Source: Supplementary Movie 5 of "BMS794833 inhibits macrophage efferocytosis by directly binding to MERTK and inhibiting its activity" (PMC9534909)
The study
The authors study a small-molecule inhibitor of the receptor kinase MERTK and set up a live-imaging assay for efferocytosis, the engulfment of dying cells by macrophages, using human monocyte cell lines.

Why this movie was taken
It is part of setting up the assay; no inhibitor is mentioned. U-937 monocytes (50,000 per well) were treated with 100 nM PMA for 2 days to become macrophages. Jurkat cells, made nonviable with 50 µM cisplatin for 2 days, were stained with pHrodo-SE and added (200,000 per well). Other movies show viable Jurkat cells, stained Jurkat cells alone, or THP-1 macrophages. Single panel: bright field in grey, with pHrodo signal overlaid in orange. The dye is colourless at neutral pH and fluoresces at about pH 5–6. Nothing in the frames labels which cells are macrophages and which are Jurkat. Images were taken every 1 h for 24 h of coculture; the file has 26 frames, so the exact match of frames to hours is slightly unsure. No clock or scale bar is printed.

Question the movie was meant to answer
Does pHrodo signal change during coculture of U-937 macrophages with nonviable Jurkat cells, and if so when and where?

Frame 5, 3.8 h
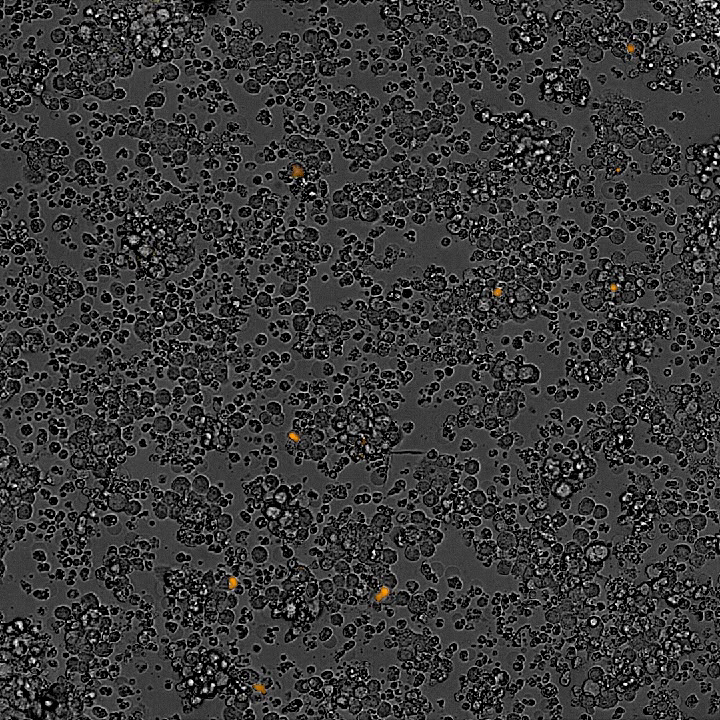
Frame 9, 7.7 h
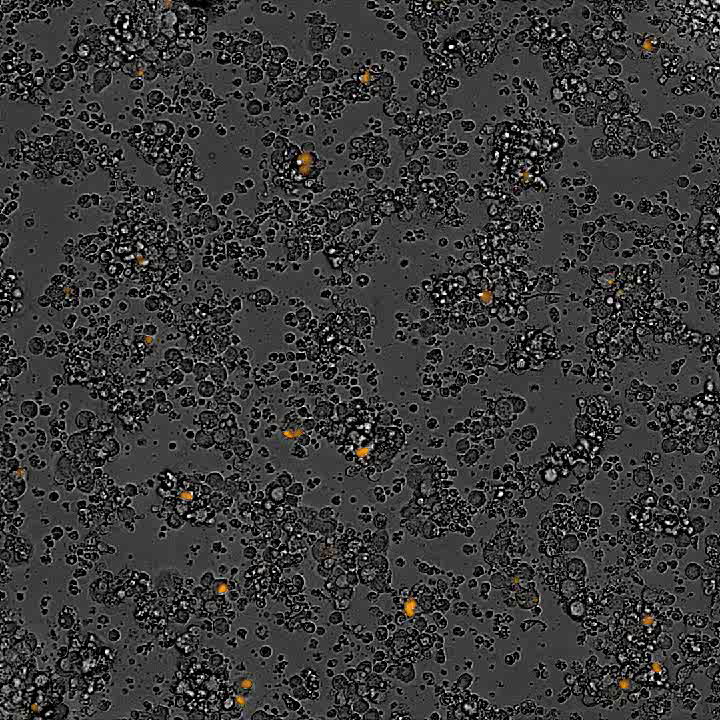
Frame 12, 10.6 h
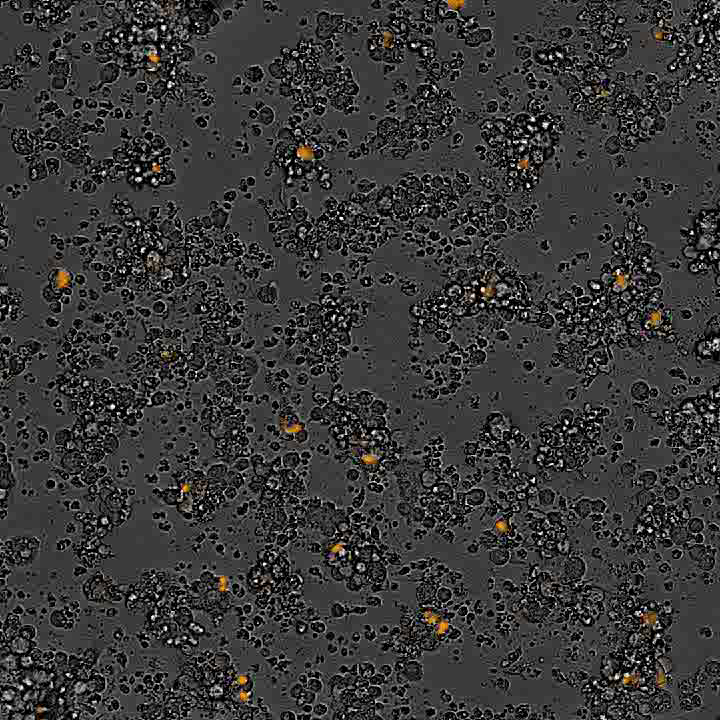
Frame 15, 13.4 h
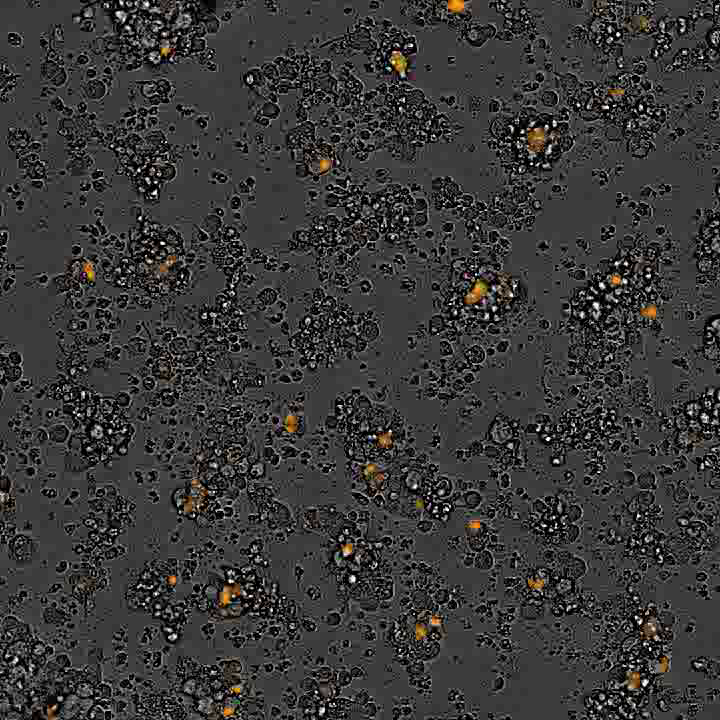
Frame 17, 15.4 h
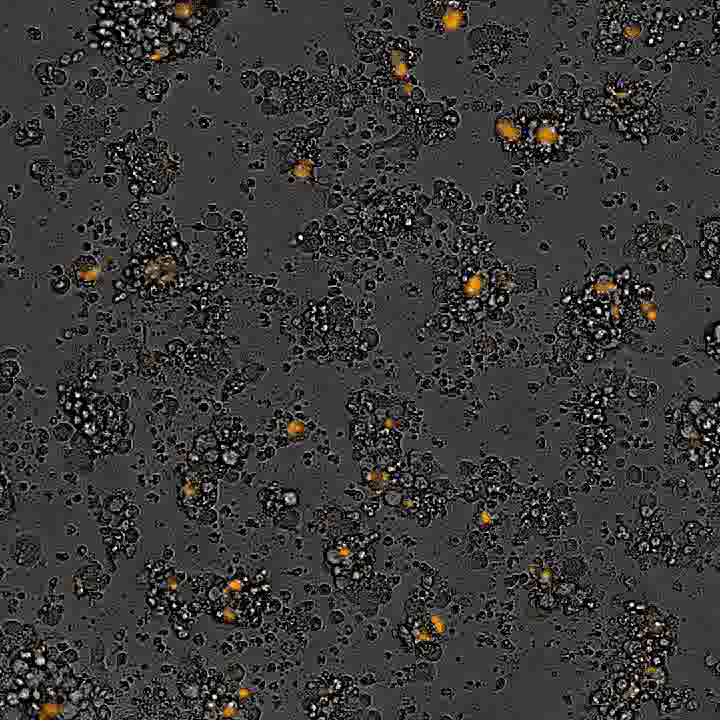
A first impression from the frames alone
One acidified corpse site stays lit for about 21 h almost in place, with no clear extinction. In the frames, a site about the size of a corpse appears by 1.9 h and can be followed at nearly the same position in almost every hourly image to 23.0 h, while neighbouring clumps move, compact and split. Its brightness and outline vary, but it does not grow steadily like the heavily loaded clusters and does not vanish. From established knowledge, a phagosome normally acidifies, digests its cargo and fragments or resolves over hours, although dye covalently bound to protein can remain in lysosomes after digestion. Inference: this may be a firmly attached macrophage that ate early and then stopped, with a stalled phagolysosome or retained dye. If common, such sites make the assay a cumulative record of past uptake rather than a measure of current uptake. The alternative is repeated replacement of cargo at one attached cell.

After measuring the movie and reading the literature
Early glowing meal persists but spreads
One small acid-dye spot beside a cell clump is lit from about 2 to 24 hours at nearly the same place, but it does not stay the same: its bright core fades while its lit area grows about two- to four-fold, so the movie cannot say whether the cell stalled, ate more, or spread the dye of one meal.

What cannot be decided comes first: this movie has no macrophage label, no pH-insensitive cargo label and no digestion reporter, and one frame per hour. It cannot show whether a phagosome stalled, nor how many meals one cell took.

What is seen is one site. It is dark in frames 1-2, then lit in 24 of 24 later frames, within about one cell width of its first position, as one connected object apart from two tiny fragments. Random positions reach the end near their start in 1.1% of trials.

The first reader's 'does not grow' is wrong, but my own measurement is not simple either. Area and summed orange signal rise with time. The size of the rise depends on the threshold: area 1.6- to 4.1-fold, signal 1.3- to 2.75-fold. The brightest pixels almost vanish, from 12-28% of the site in frames 3-6 to 0-1% in frames 14-25, and red reaches 253-255 in frames 4-6. A fading core with a spreading dim area fits dye moving from one corpse through the cell at least in part; the higher sum leaves room for later uptake. A second lobe near frames 9-11 is suggestive, and later shapes are spoiled by compression.

Lasting sites are a minority here. Five of 18 early sites reach frame 23 or later and 3 of 18 stay within 20 px; 6 of the other 13 tracks have no lit object nearby after loss, so they faded or left. With THP-1, 30 of 64 reach the end, and with U-937 and particles 20 of 120. Jurkat alone and U-937 with viable Jurkat show no lit objects.

The best reading, an inference at about 75%, is one slowly moving U-937 macrophage or small group that ate early, kept acid-lit dye, and spread it, added cargo, or both. 'Ate and stalled' is about 10%, replacement by other cells about 12%. The idea that 24-h signal is a cumulative record fits this site only; sites that go dark or leave warn against extending it to all cells.

The paper reports rising signal 'saturated at 24 h' and shows 6-h stills and one bar per condition; Figs. 5 and 6 use THP-1 at 24 h only. I found no single-site traces. Day-long pHrodo retention is known for bacteria and successive corpse uptake for CharON. What is left as new is one single-site trace, of low interest.

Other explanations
(1) Ate once and stalled in digestion (first reader): about 10%. For: signal flat frames 3-8, never dark. Against: core fades and lit area spreads, which a static stalled corpse does not predict. No digestion test exists here. (2) Replacement by successive loaded cells: about 12%. For: hourly sampling, frame-13 dip, block noise; 6 of 18 other tracks leave or fade. Against: no dark frame, steps within a cell width, chance about 1%. (3) Stained debris or autofluorescence without a macrophage: about 2%. Against: dark in frames 1-2, changes shape, 0 objects in Jurkat alone. (4) Stale codec colour block: about 1%. Against: changes shape and position in frames 3-11 and is redrawn in frames 24-26.

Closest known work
Nearest, opened: PMC5012892, pHrodo S. aureus in BMDMs plateaus at about 4-5 h and stays constant to 24 h. Same: dye signal kept for a day. Differs: bacteria, mouse cells, population average. Opened: PMC7612538, CharON: macrophages engulf successive corpses, vary in burden, and engulf before older cargo is acidified; differs in reporter and system. PMC9184625: CypHer signal rises as Jurkat-GFP is lost, so acid signal and cargo loss are separable. PMC4686065: pHrodo Jurkat in human macrophages, imaged early to avoid digestion effects. Left as new: only a single-site trace for a Jurkat corpse with U-937 over 24 h (1 site). Abstract only: PMC10870015, PMC5261003.

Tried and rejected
Non-growing site: rejected for lit area and summed signal, but the size of growth depends on threshold and the core fades. Unique site: rejected (5 of 18 survive). Typical site: also rejected (13 of 18 do not survive in tracking). My earlier statement that growth is about 4-fold is narrowed to 1.6- to 4.1-fold area by threshold. My earlier remark of no red saturation is corrected: red reaches 253-255 in frames 4-6. Chance overlap: rejected (1.1%). A check returned nothing and was replaced by a check. Site (233,577), an even earlier one, ends inside a lit clump, so its identity is unsure.

